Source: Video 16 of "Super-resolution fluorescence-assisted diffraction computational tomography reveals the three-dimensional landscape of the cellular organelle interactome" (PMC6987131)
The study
The authors built a microscope combining label-free 3D optical diffraction tomography (ODT), which maps refractive index, with 2D super-resolution fluorescence (Hessian SIM), and use it to follow organelles in living cells.

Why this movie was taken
It belongs to a set on mitochondria near other organelles, here vacuoles the authors call dark-vacuole bodies (DBs). The cell is live, apparently an untreated COS-7 (not stated for this movie). One panel, ODT only, no fluorescent label. Grey level is refractive index difference (Δn -0.013 black to 0.027 white). In the paper's ODT images, worm-like segments are mitochondria, the brightest vesicles lipid droplets, larger less bright vesicles late endosomes/lysosomes, and vacuoles darker than the cytosol DBs. The view is apparently a single optical plane. 60 frames, about 5 s apart; the clock (min:s) runs 00:00 to 04:55. Scale bar 1 µm.

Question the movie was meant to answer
How do mitochondria and dark vacuoles behave when near each other, and does either change in shape, position or number?

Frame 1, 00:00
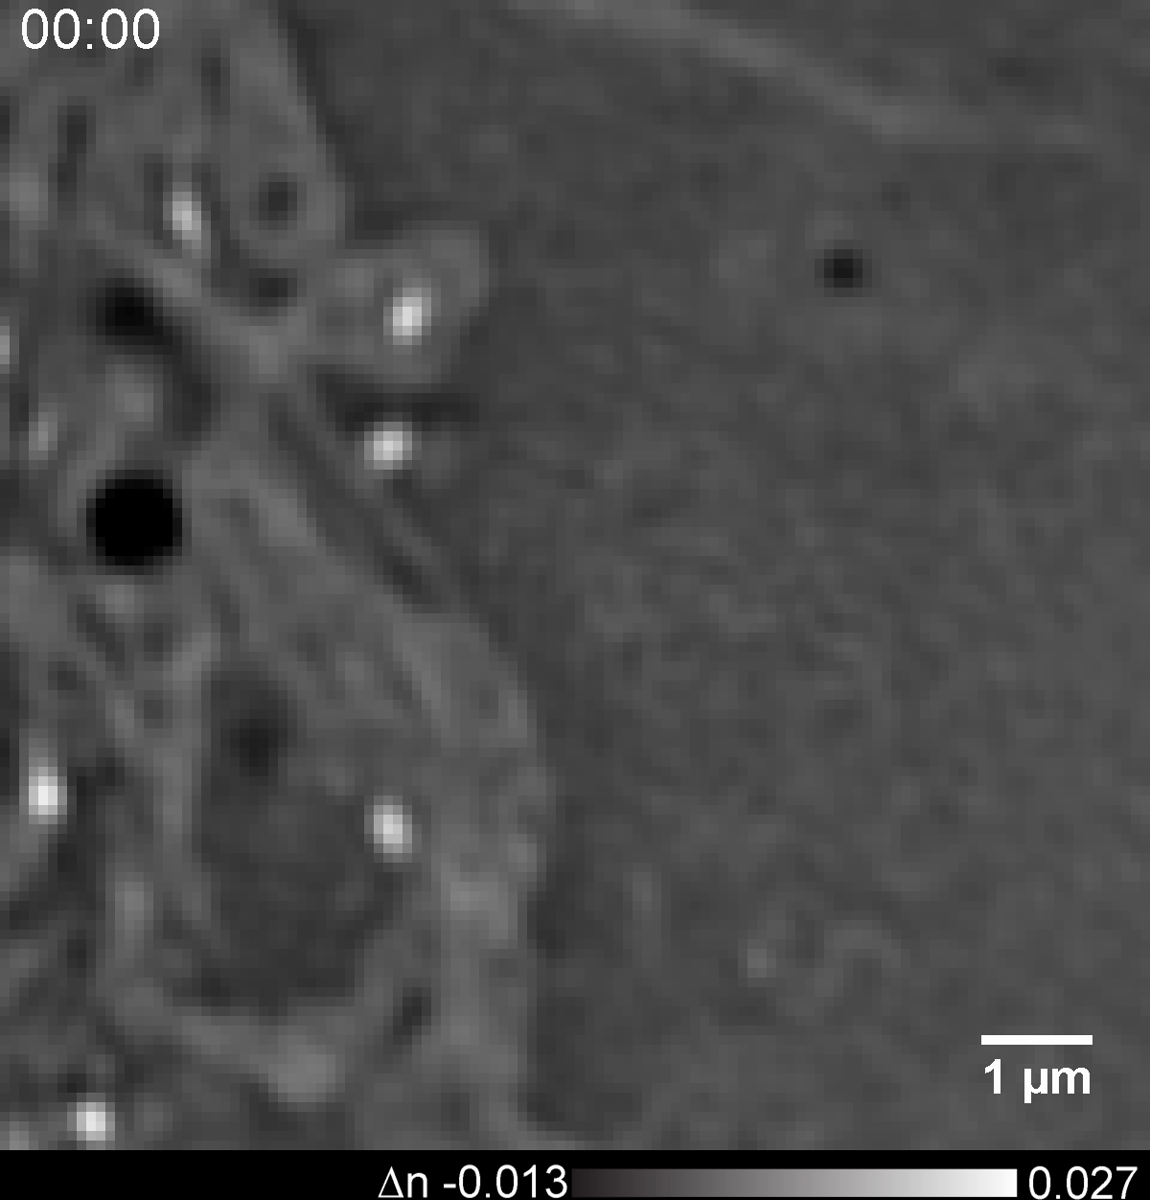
This living cell packs mitochondria, lipid droplets and fluid-filled vacuoles into one crowded region of cytoplasm, and contrast comes only from how much dry mass each holds. Mitochondria are dense with protein and membrane, so they stand out as moderately bright worm-like segments, while lipid droplets, with their cores of neutral lipid, are the compact brightest spots. Dark-vacuole bodies fall below the cytosol in refractive index, so their lumen is probably dilute and watery; their identity cannot be read from this frame.

Mitochondria normally travel along microtubules, bend, divide and fuse, and in other work organelle contacts help position these events. The movie asks whether such behaviour links mitochondria and vacuoles.

At the start, one round vacuole about 0.8 µm wide sits among the mitochondria, its lumen at the bottom of the index scale. Its circular outline suggests a membrane under even tension. Smaller or fainter dark spots lie near the curved mitochondria beside it and in a pocket enclosed by mitochondrial loops, where the cytosol itself is lower in index than in the open periphery; some are perhaps vacuoles partly out of plane, others merely cytosol between organelles. A vacuole of about 0.4 µm stands alone in the smooth, organelle-poor area beyond, a useful comparison. Closeness in one plane does not prove contact, and one frame cannot show movement.

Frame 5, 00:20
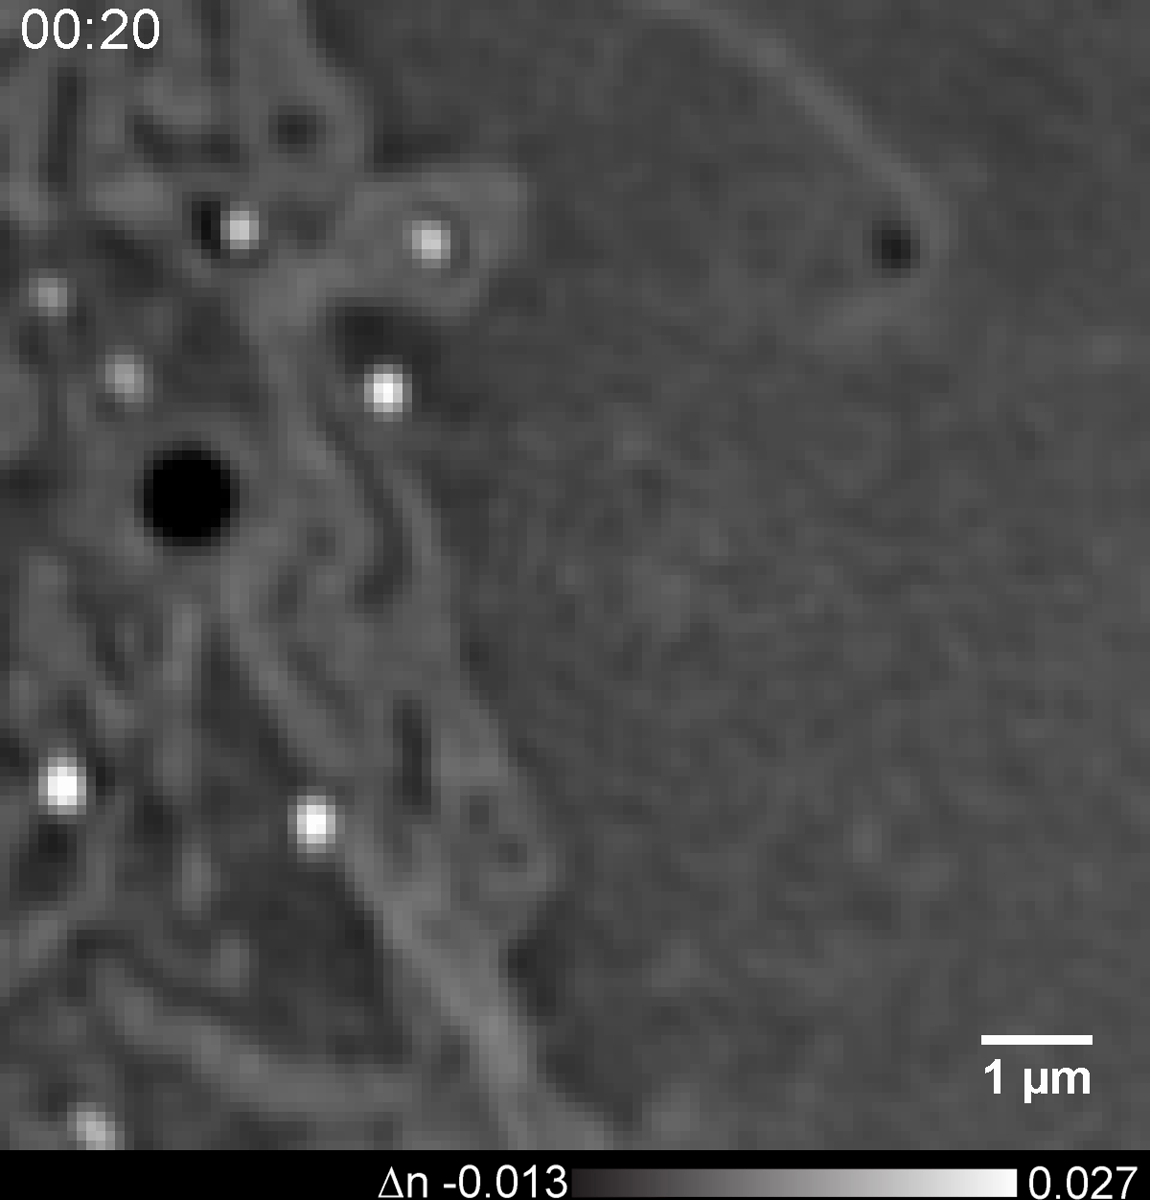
The large vacuole is being moved, not drifting passively, and it keeps its size as it goes. It slides about 0.65 µm away from its starting place over the first 10 s, slows to a quarter-micron step, then jumps roughly 1 µm back toward the mitochondrial strands between 00:15 and 00:20. At about 0.2 µm/s, that is probably too fast for free diffusion of so large a body in crowded cytoplasm, so intermittent microtubule motors or a pull from neighbouring organelles are likelier. It stays round and about 0.8 µm wide, so there is no sign of swelling, emptying or fusion.

The mitochondria around it bend and rearrange, and a lobe enclosing a lipid droplet shifts together with that droplet, suggesting they are mechanically linked. Droplets deeper in the cluster barely move, so this is not whole-cell drift.

The small outlying vacuole no longer serves as an isolated comparison: a thin filament, possibly a mitochondrion, curves around its far side from 00:15. Whether they touch is unresolved.

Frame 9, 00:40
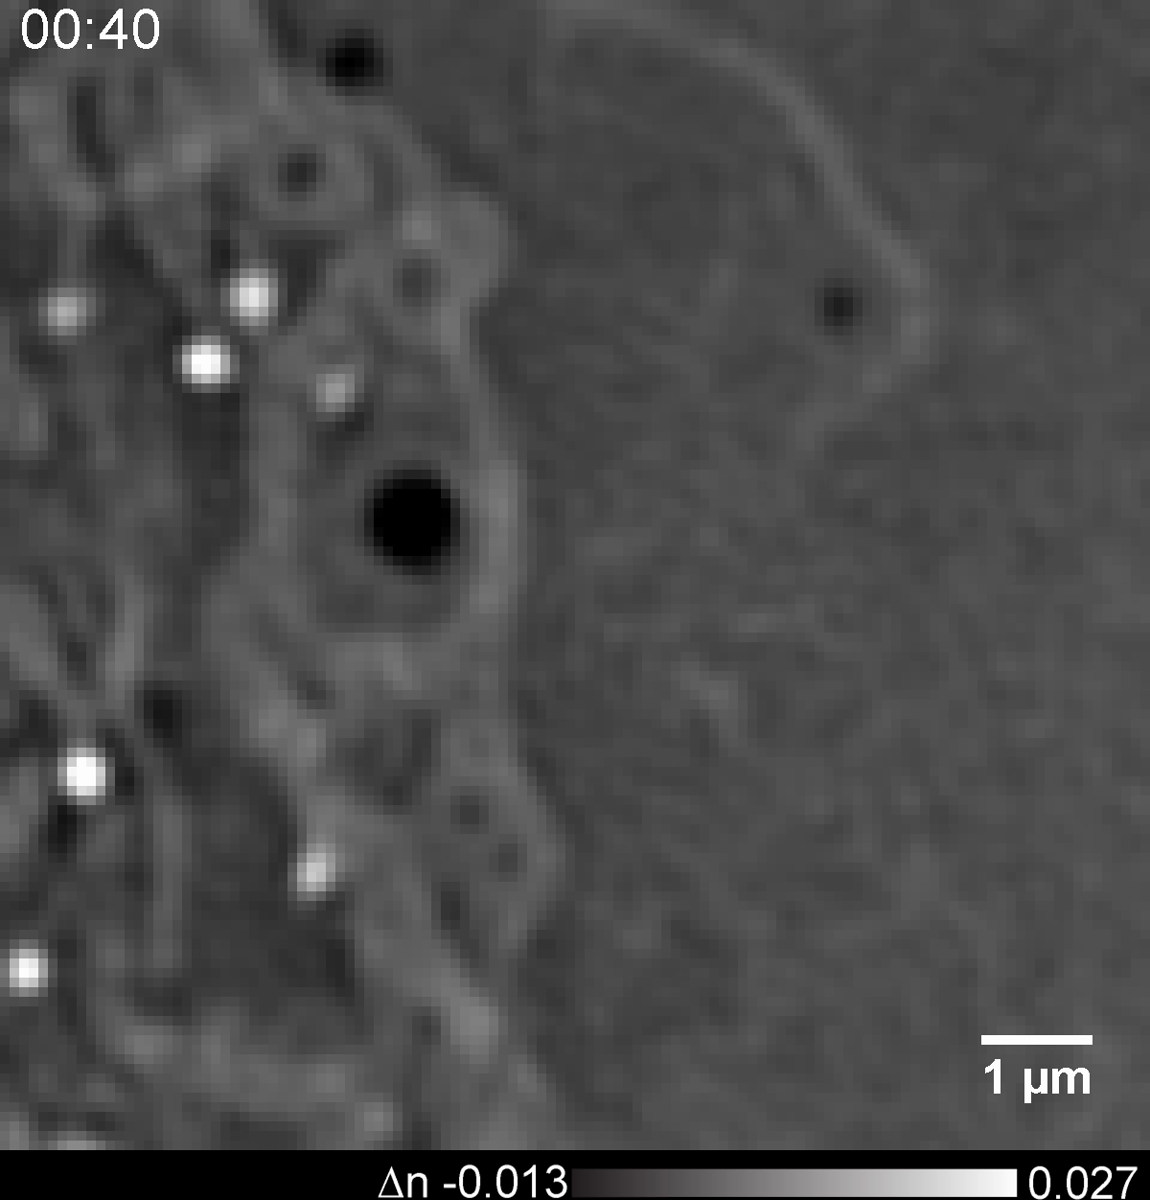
The large vacuole makes another directed run and ends up in a pocket framed by mitochondria. It covers about 1 µm by 00:25, reaching a mitochondrial strand, and another 0.8 µm by 00:30, when mitochondria lie on both sides of it. It then pauses before edging toward the outer strand, which bows slightly around it by 00:40. This run-and-pause pattern favours motor transport. Passage above or below a strand, or a shift of the strand itself, could explain the apparent crossing; no mitochondrial division is resolved. The vacuole looks stretched at 00:25, at full speed, and is round and about 0.8 µm wide again once it stops, so the stretch is either movement during acquisition or a brief deformation.

A smaller vacuole sits inside a mitochondrial loop at 00:30–00:35, and one lies just outside the network at 00:40, probably the same one leaving.

The outlying vacuole and the bend of its filament shift together until a gap opens, arguing against a tight, lasting tether. The lobe noted earlier persists without its bright droplet, weakening my suggestion that they were mechanically linked.

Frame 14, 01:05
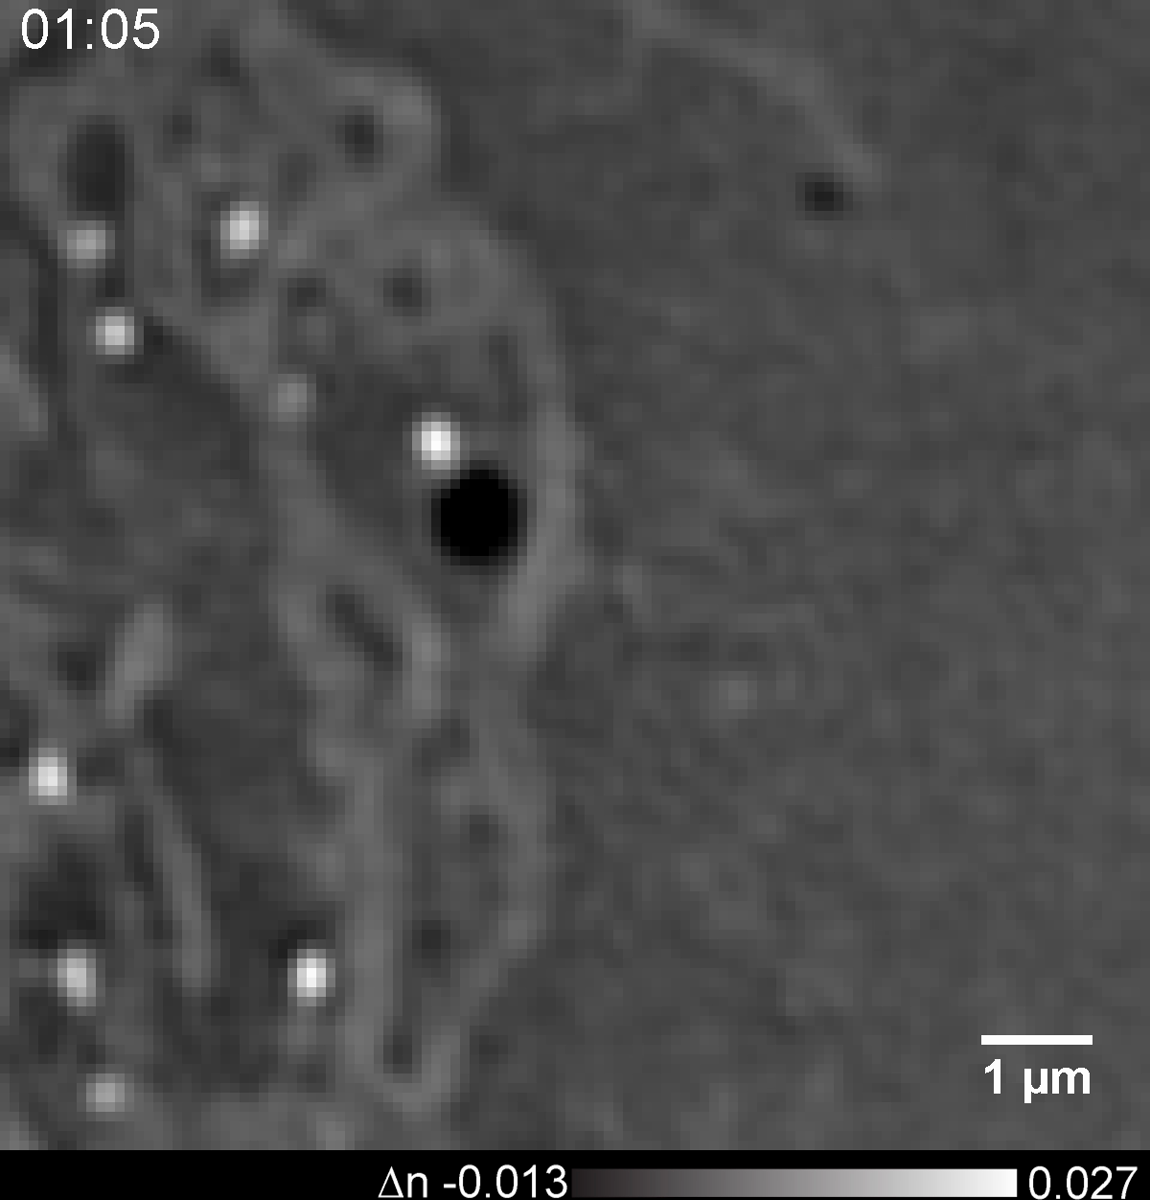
The large vacuole stays confined in its mitochondrial pocket, shuffling about half a micron at a time. It slips about 0.5 µm along the outer strand by 00:45, lingers until 01:00, then moves up against the strand by 01:05. The strand bows outward first: it shifts about 0.35 µm by 01:00 while the vacuole lags and the space between them widens, and only then does the vacuole close in. Pushing by the vacuole therefore cannot explain the start of the bow; mitochondrial remodelling, a pull on the strand or local cytoplasmic movement is likelier. The vacuole remains round and about 0.8 µm wide, with no sign of fusion or emptying.

A lipid droplet in the same pocket moves about 1 µm between 01:00 and 01:05 and ends beside the vacuole. They had neared and separated earlier, so this may be a chance encounter.

Deeper in, mitochondrial strands open into a loop by 00:50, then narrow around a slit. The lumen is only cytosol-dark, suggesting flexible or overlapping mitochondria rather than another vacuole.

The outlying vacuole shifts about 0.7 µm as its filament retracts or leaves the plane, staying near its end. This renewed co-movement weakens my case against a tether; a loose link or shared track remains possible. The small vacuole outside the network leaves the field by 00:50.

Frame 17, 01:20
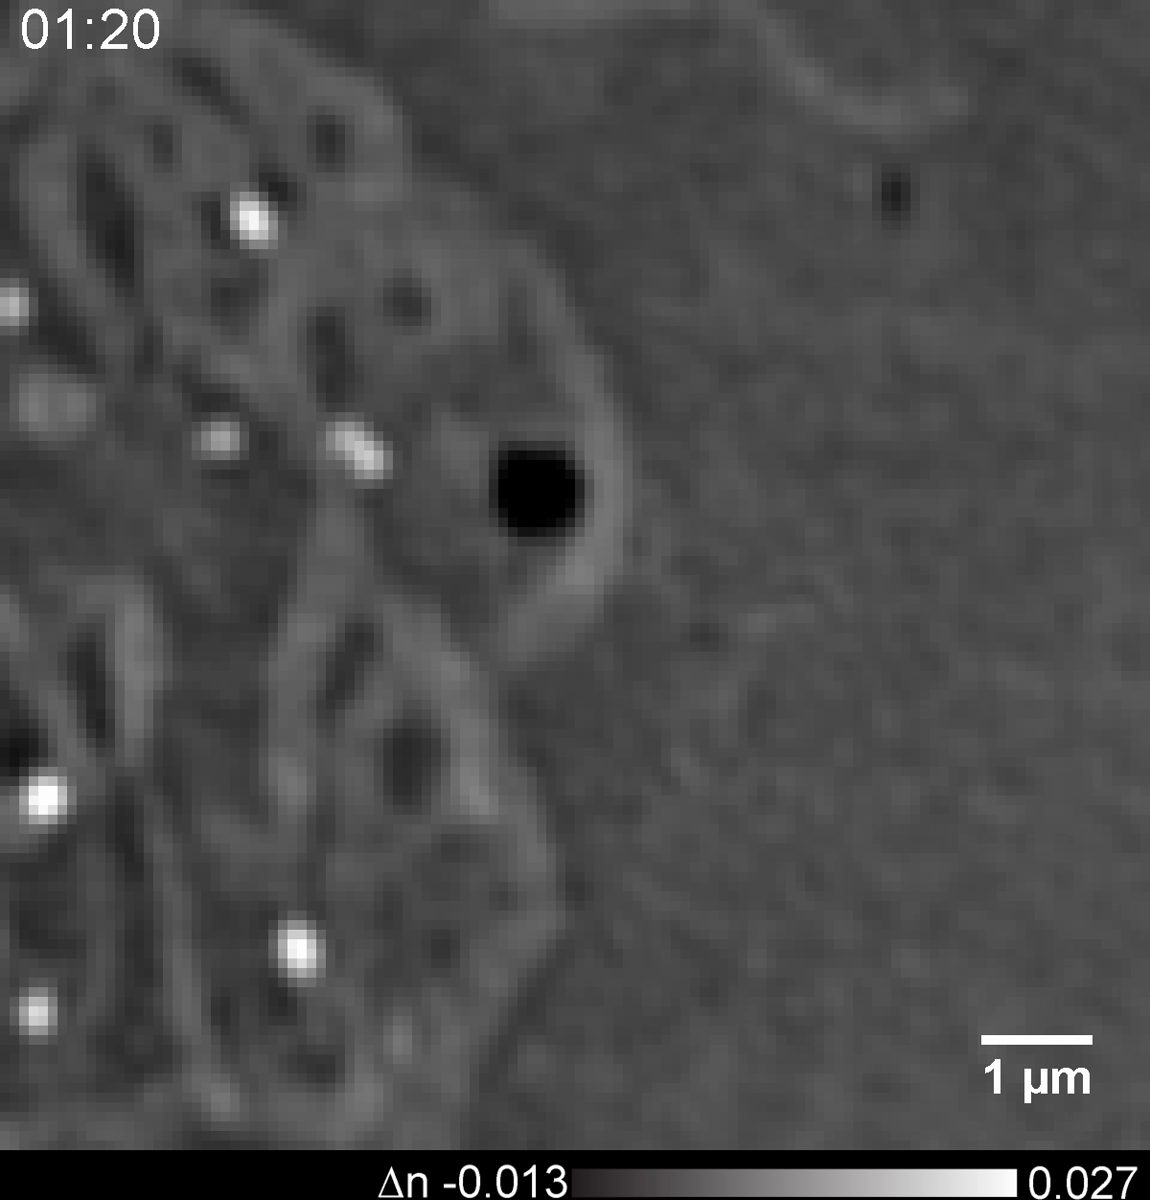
The large vacuole and the outer mitochondrial strand now move outward together. The vacuole advances about 0.6 µm, slowing as it goes, while the strand beside it bows out by a similar amount and their spacing stays narrow. The vacuole may be pushing the strand or be coupled to it, but both could equally be carried by a shared track or by local cytoplasmic movement. It keeps its size and round outline, so its membrane shows no visible strain.

The droplet beside the vacuole backs away by 01:10, so their meeting was brief. Two droplets are separate at 01:15, and a two-lobed pair lies near the inner strand at 01:20; this shows close approach or overlap, not fusion.

Below, the mitochondrial slit opens and narrows again as neighbouring loops rearrange, which fits flexible, sliding tubules; no division is resolved.

The outlying vacuole moves about 0.65 µm by 01:15, then stops. Its filament re-extends past it but now lies roughly 0.7 µm away, arguing again against a tight tether.

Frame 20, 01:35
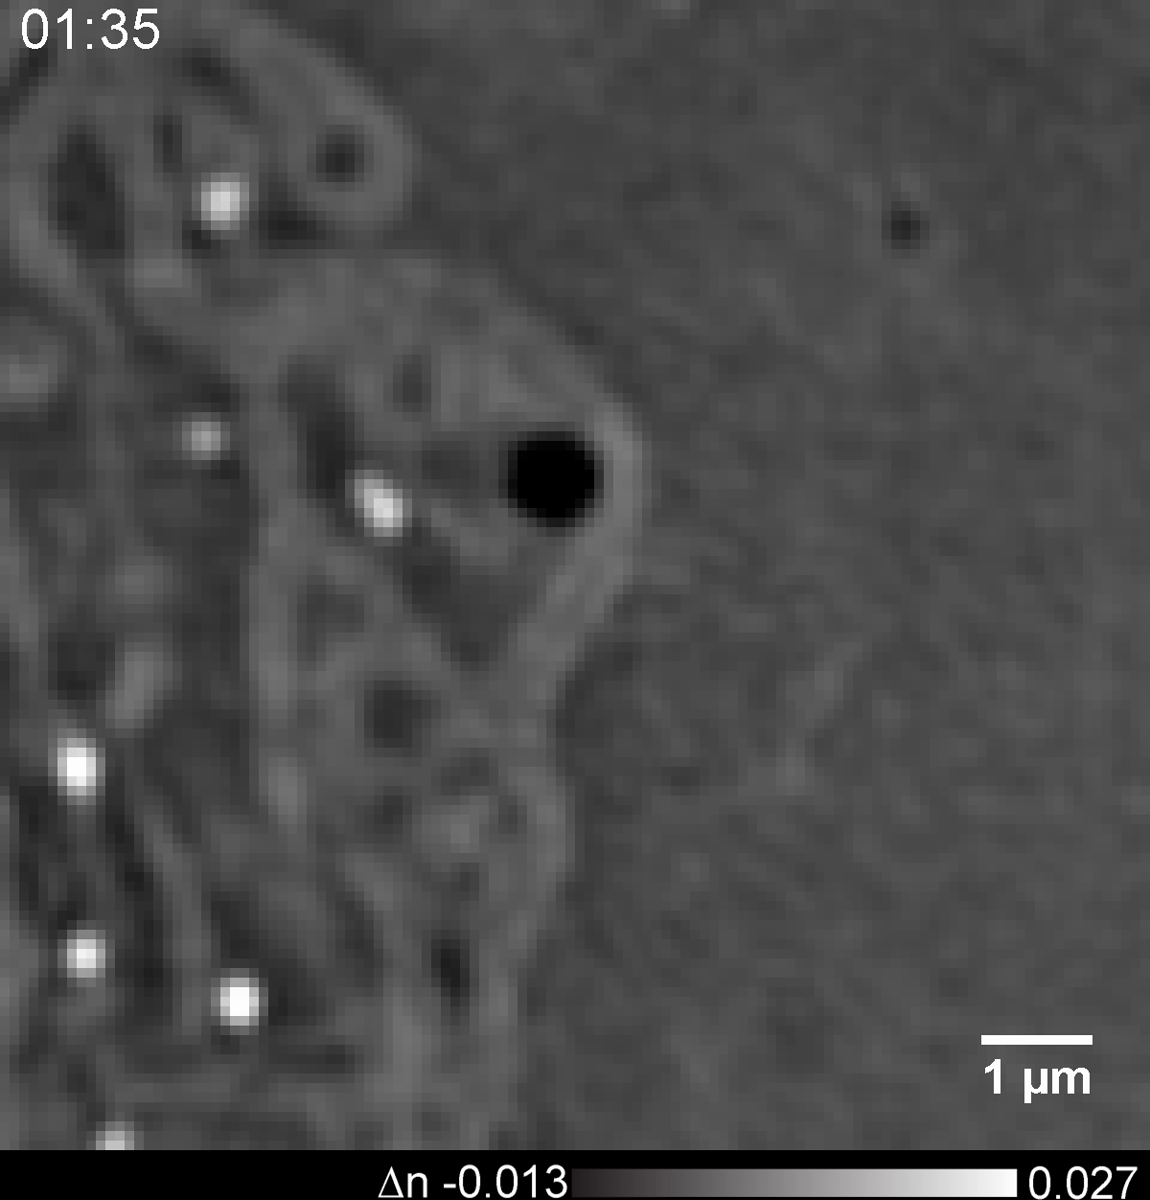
The large vacuole has mostly parked against the outer mitochondrial strand, while the mitochondria reshape around it. It creeps only about 0.2 µm in 15 s, round and unchanged in size, so the faster outward run has ended. The strand nevertheless bends into a tighter curve with its apex beside the vacuole. Because the vacuole barely moves as this happens, its pushing alone probably does not explain the bend; remodelling or pulling of the mitochondria may contribute.

Below the vacuole, the strand's lower end meets the neighbouring network by 01:25 and stays continuous with it in outline, which could be fusion or overlap. Deeper in, a hairpin-like loop is reduced to a short rod by 01:35; division and part of the loop leaving the plane look the same here.

The droplet pair turns, looks like one round spot at 01:30, then elongates again, so stacking in depth fits better than fusion.

The outlying vacuole only wobbles while its filament withdraws or leaves the plane, further evidence against a tight tether.

